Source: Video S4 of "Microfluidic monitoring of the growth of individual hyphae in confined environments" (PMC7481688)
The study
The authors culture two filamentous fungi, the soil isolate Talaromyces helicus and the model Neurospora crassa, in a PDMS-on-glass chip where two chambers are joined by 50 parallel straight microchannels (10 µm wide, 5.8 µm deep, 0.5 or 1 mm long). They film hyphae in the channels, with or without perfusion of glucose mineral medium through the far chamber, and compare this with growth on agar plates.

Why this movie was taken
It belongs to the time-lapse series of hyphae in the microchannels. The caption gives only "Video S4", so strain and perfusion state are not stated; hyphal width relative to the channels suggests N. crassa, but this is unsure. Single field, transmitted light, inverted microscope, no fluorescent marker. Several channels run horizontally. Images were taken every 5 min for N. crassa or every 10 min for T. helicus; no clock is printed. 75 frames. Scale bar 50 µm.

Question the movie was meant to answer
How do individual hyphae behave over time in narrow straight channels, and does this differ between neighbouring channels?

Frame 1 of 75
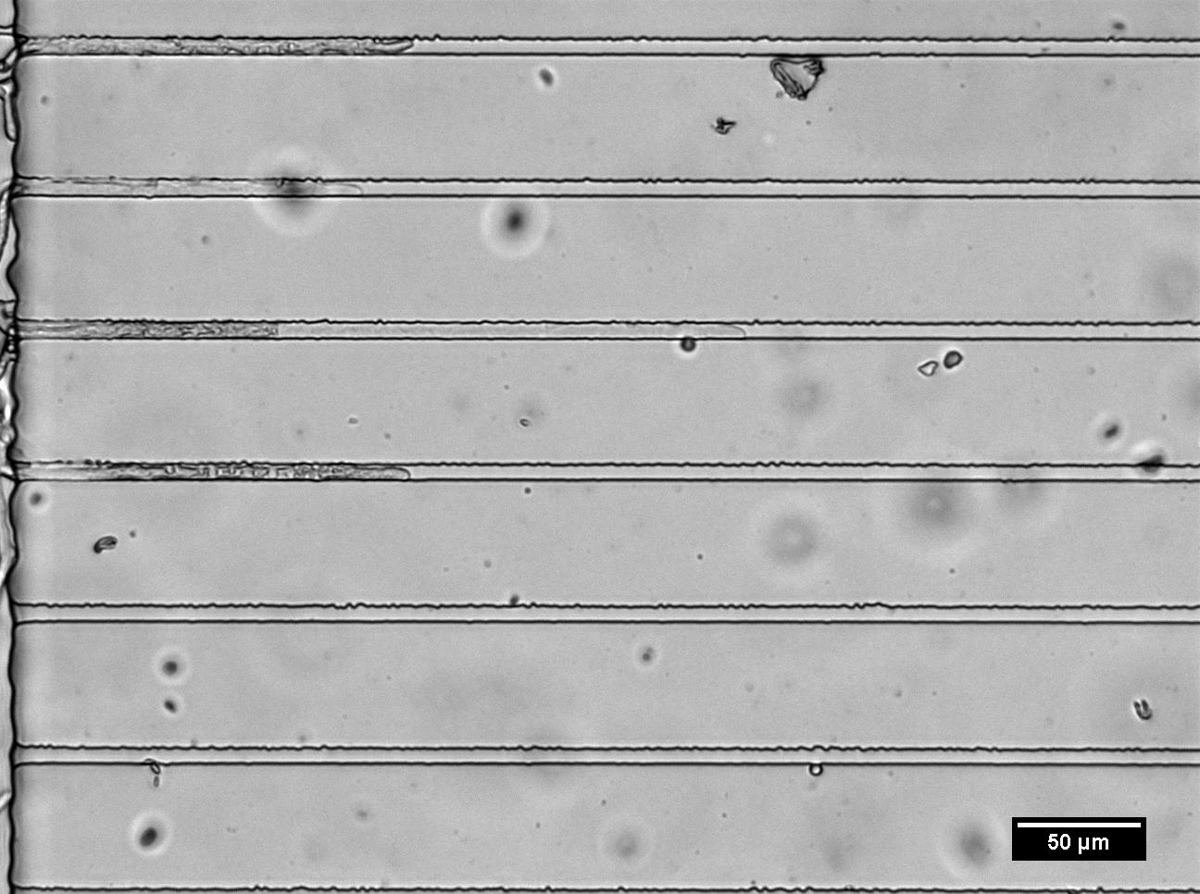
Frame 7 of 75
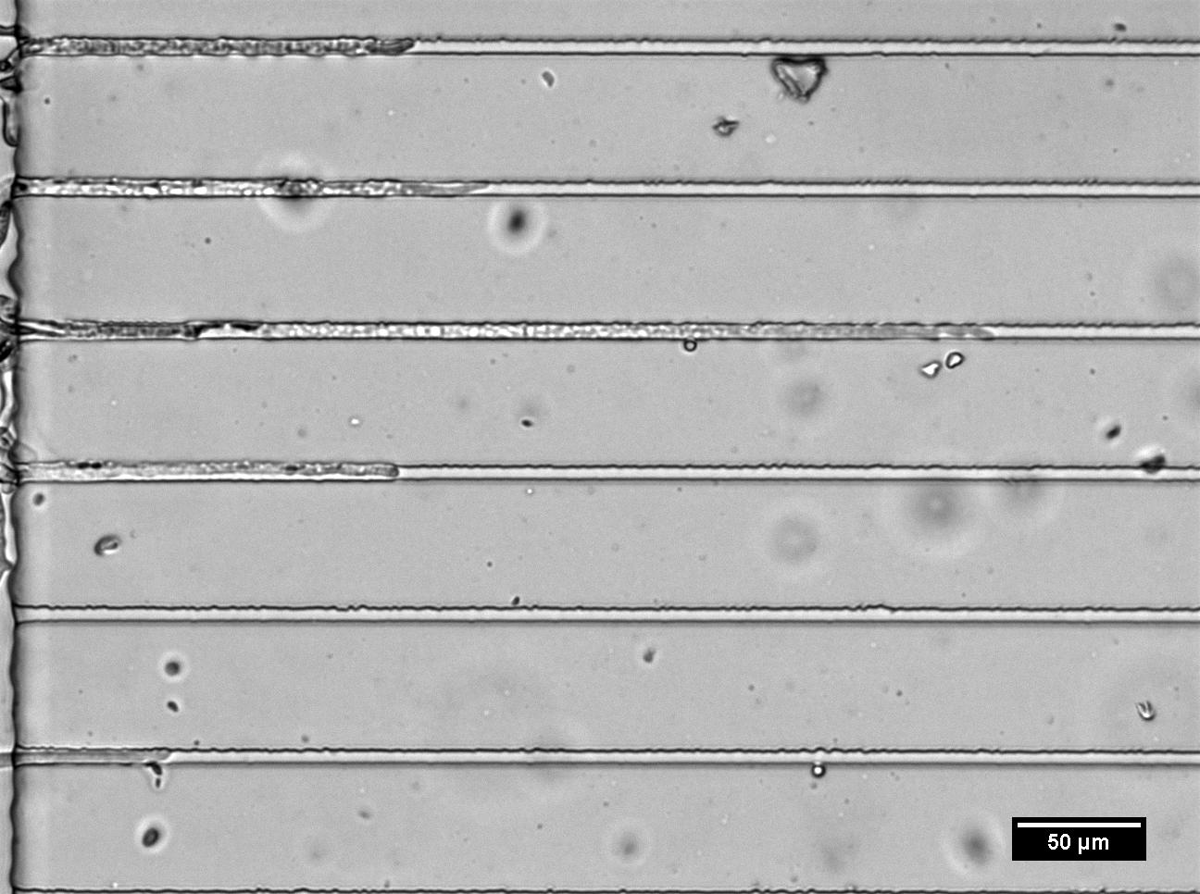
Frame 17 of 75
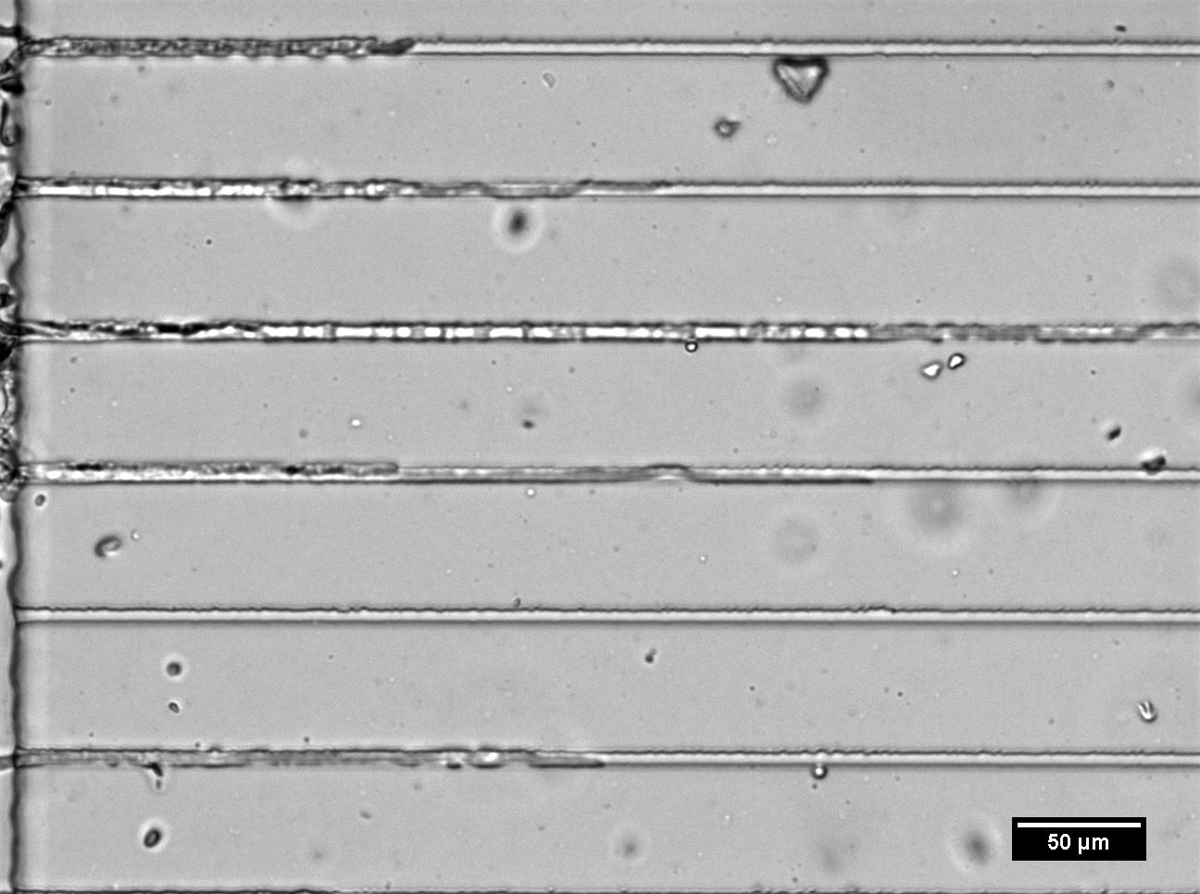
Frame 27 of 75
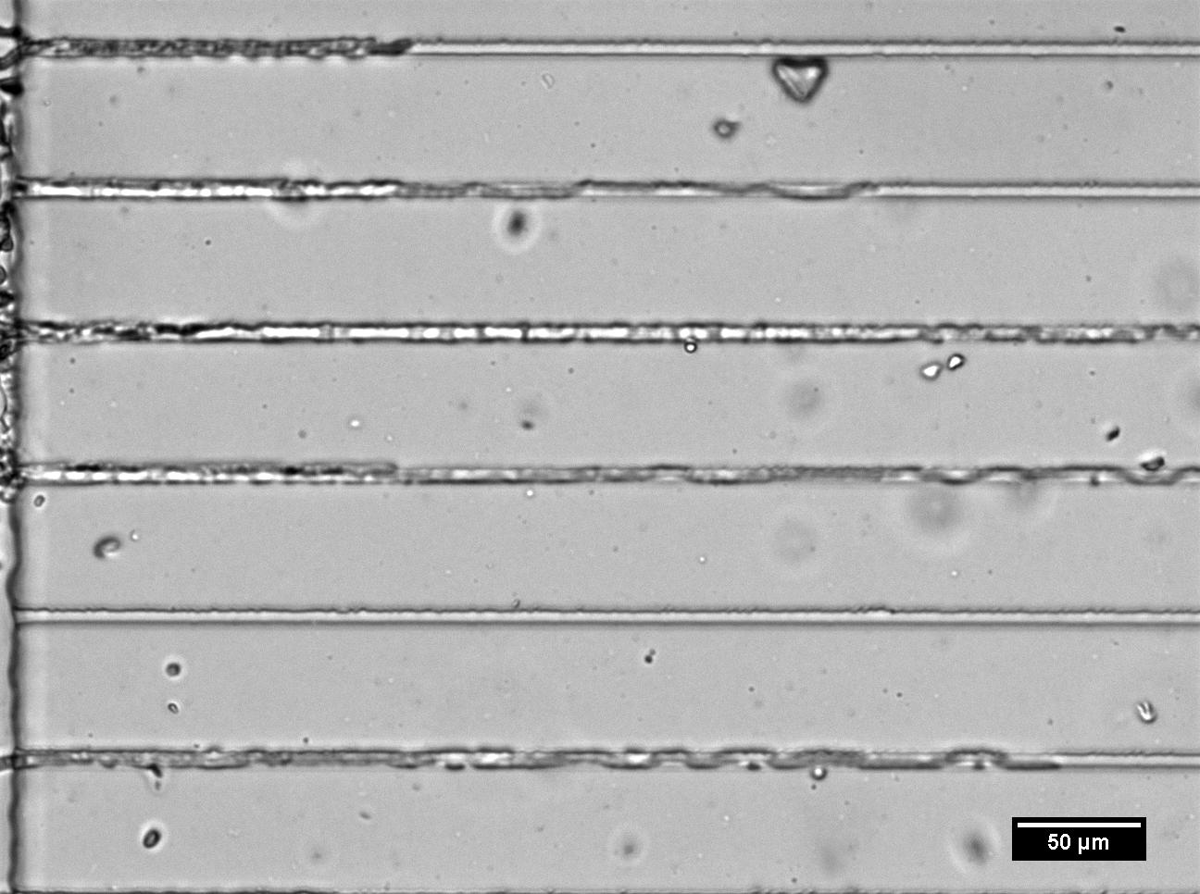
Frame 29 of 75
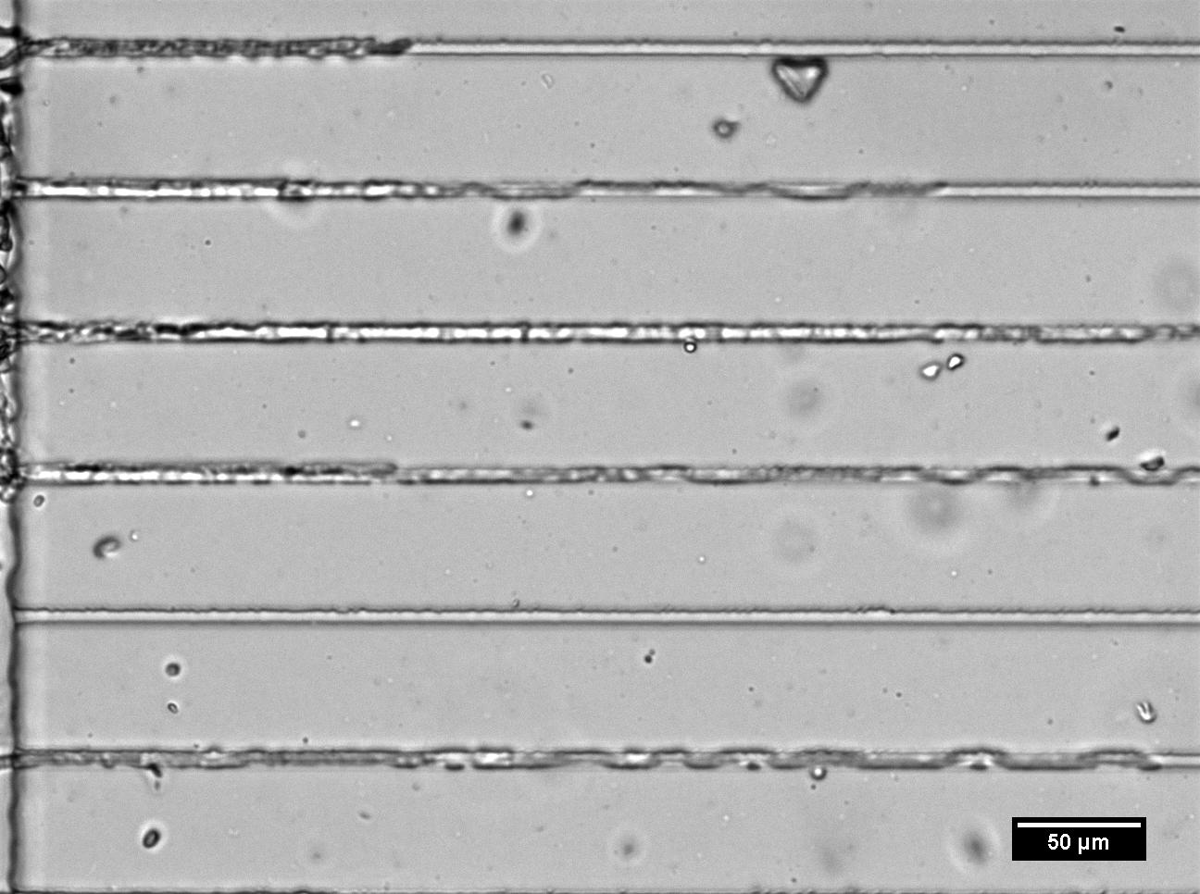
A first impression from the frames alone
A newcomer passes an arrested hypha that filled most of the channel with almost no loss of speed. Frames: the rear edge of the dark contents moves toward the old tip at about 20 µm per frame in frames 1-7. A thin tip then emerges and runs along the free channel at about 19 µm per frame. The old rounded end stays within about 5 µm of its place, and its remains are left as a strip against one wall. Inference: the old hypha had so little turgor that it collapsed like an empty sleeve, so the obstacle cost the growing apex almost nothing. Its full-width dark contents became a thin pale strip, so it must have lost volume by leakage, not only been pushed aside. Growth inside the old wall for part of the way (intrahyphal growth, known in other fungi) is not excluded in frames 1-7, before the two tubes are resolved side by side.

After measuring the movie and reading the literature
Growing hypha squeezes past a limp, stopped hypha
In one channel a growing fungal thread ran about 110 µm beside a stopped thread that nearly filled it, pressing it aside with no slowdown relative to its later speed, but in a second channel of the same movie a newcomer beside a similar stopped thread slowed almost to a halt.

Limits first. Nothing here measures turgor, wall position in depth, or the speed of the newcomer before contact. And the claim repeats in only one of the two readable cases in this movie.

In channel 4 a dark, stopped hypha nearly fills the width, with a rounded tip about 165 µm into the channel. Over frames 1-7 a dark-to-pale front moves along it; at frame 8 a growing tip appears beyond its end, against the lower wall. Front and tip are one continuous track: 21.1 µm per frame beside the old hypha, 17.3 just past it, 21.0 later. An independent fit gives 22.2 beside it, with no resolved slowing between the first and second halves; that fit fails past the end. So the tip is no slower beside the obstacle than after it. It may still be slower than with no obstacle: empty channels ran at 18.1 and 27.6.

The newcomer probably lies beside the old wall. Its taper is at the lower wall from frame 2, and it leaves under an intact, narrowed end. Later the lower strip is about twice as active as the upper one, but the upper strip is not still, so overlap in depth or growth inside the old wall is not fully excluded.

The old hypha was soft: about 40% of its visible width was lost and its end drew back 5 µm, mostly before the front arrived. This suggests low turgor and perhaps fluid loss. It did not become a thin strip, and its paling is not evidence of leakage because focus drifts and packing alters contrast.

Channel 1 limits the claim. From frame 49 a newcomer grows along a similar dark hypha, slows from 10.5 to 0.7 µm per frame, recovers a little, and has not reached the old tip by frame 75. Its brightness and activity match live hyphae, not empty channel. The other three movies have no arrested hypha being passed.

The paper says second hyphae do enter occupied channels and are on average 69% slower in N. crassa, probably this strain. Channel 1 fits that rule; channel 4 is an exception the paper does not describe in its text or in Figures 1 and 3-7. N. crassa is known to follow rigid walls at unchanged speed and to slow in very tight rigid channels.

What remains new is one well-resolved example of a tip flattening a stopped hypha without slowing. That the first hypha's turgor sets the cost is a hypothesis resting on one case against one.

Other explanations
1. Intrahyphal growth inside the old wall (~10%). For: tubes are not resolved in f1-2, and the upper strip is not fully static later (frame change 9.1 against 2.6 in an empty channel; lower strip 18.1). Against: taper at the lower wall from f2, and exit beside the intact rounded end. A side exit near the apex is not excluded.
2. Newcomer overlaps the old hypha in depth (not excluded). The same upper-strip activity fits this; then the 40% width loss is a projected value, not a volume loss.
3. Spontaneous shrinkage or peeling, newcomer arriving independently (~4% in channel 4). For: the end retracts before contact. Against: front and tip are continuous in position and speed. For channel 1, a medium-filled gap is now disfavoured, since the pale region matches live hypha in brightness and activity, not empty channel.
4. Focus artefact. It explains part of the darkening and perhaps the paling, not a front at 21 µm/frame beside a nearly fixed tip.
5. Branch or regrowth of the same hypha. Not excluded; origin precedes f1.
6. Normal-turgor, merely elastic old hypha (~12%). Against: retraction and lasting flattening.

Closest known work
PMC7481688 (source, opened) is nearest: second hyphae enter occupied channels, on average 69% slower in N. crassa. Channel 1's slowdown fits this. Left as new: one example in which an arrested first hypha is flattened and passed without slowdown relative to the tip's later speed.
PMC6613077 (opened by keyword): N. crassa follows immobile walls met at acute angles ('nestling'), apical extension unchanged. Same: a glancing obstacle can cost little. Differs: PDMS, not a yielding hypha.
PMC8092280 (opened by keyword): N. crassa often slows or stops in 1 µm channels. Differs: rigid gap, no second hypha.
PMC8262946, PMC5567307, PMC5519613: abstracts only (commentary on PMC8092280; intrahyphal hyphae in a mutant; compartment autonomy).
Searches in checks found no direct account of a tip flattening an arrested hypha.

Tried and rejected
Against my reading: channel 1's newcomer nearly stalls, and my earlier idea that it might be only a medium gap is disfavoured. The upper strip in channel 4 is not static (9.1 against 2.6). Empty channel 5 was about 30% faster. The step-time fit past the old end (11.8) disagrees with hand positions (17.3).
Failed or limited methods: automatic frame differences failed in channels 2, 3 and some frames elsewhere because of vacuoles; fronts were hand-read. Brightness was rejected as a leakage measure. Texture flow near the front was erratic; windows near the old end mostly moved backward 1-4 px/frame, with exceptions. Channel 3's dark segment, with pale tubes entering from the left and a bright body spreading backward, was not resolved.

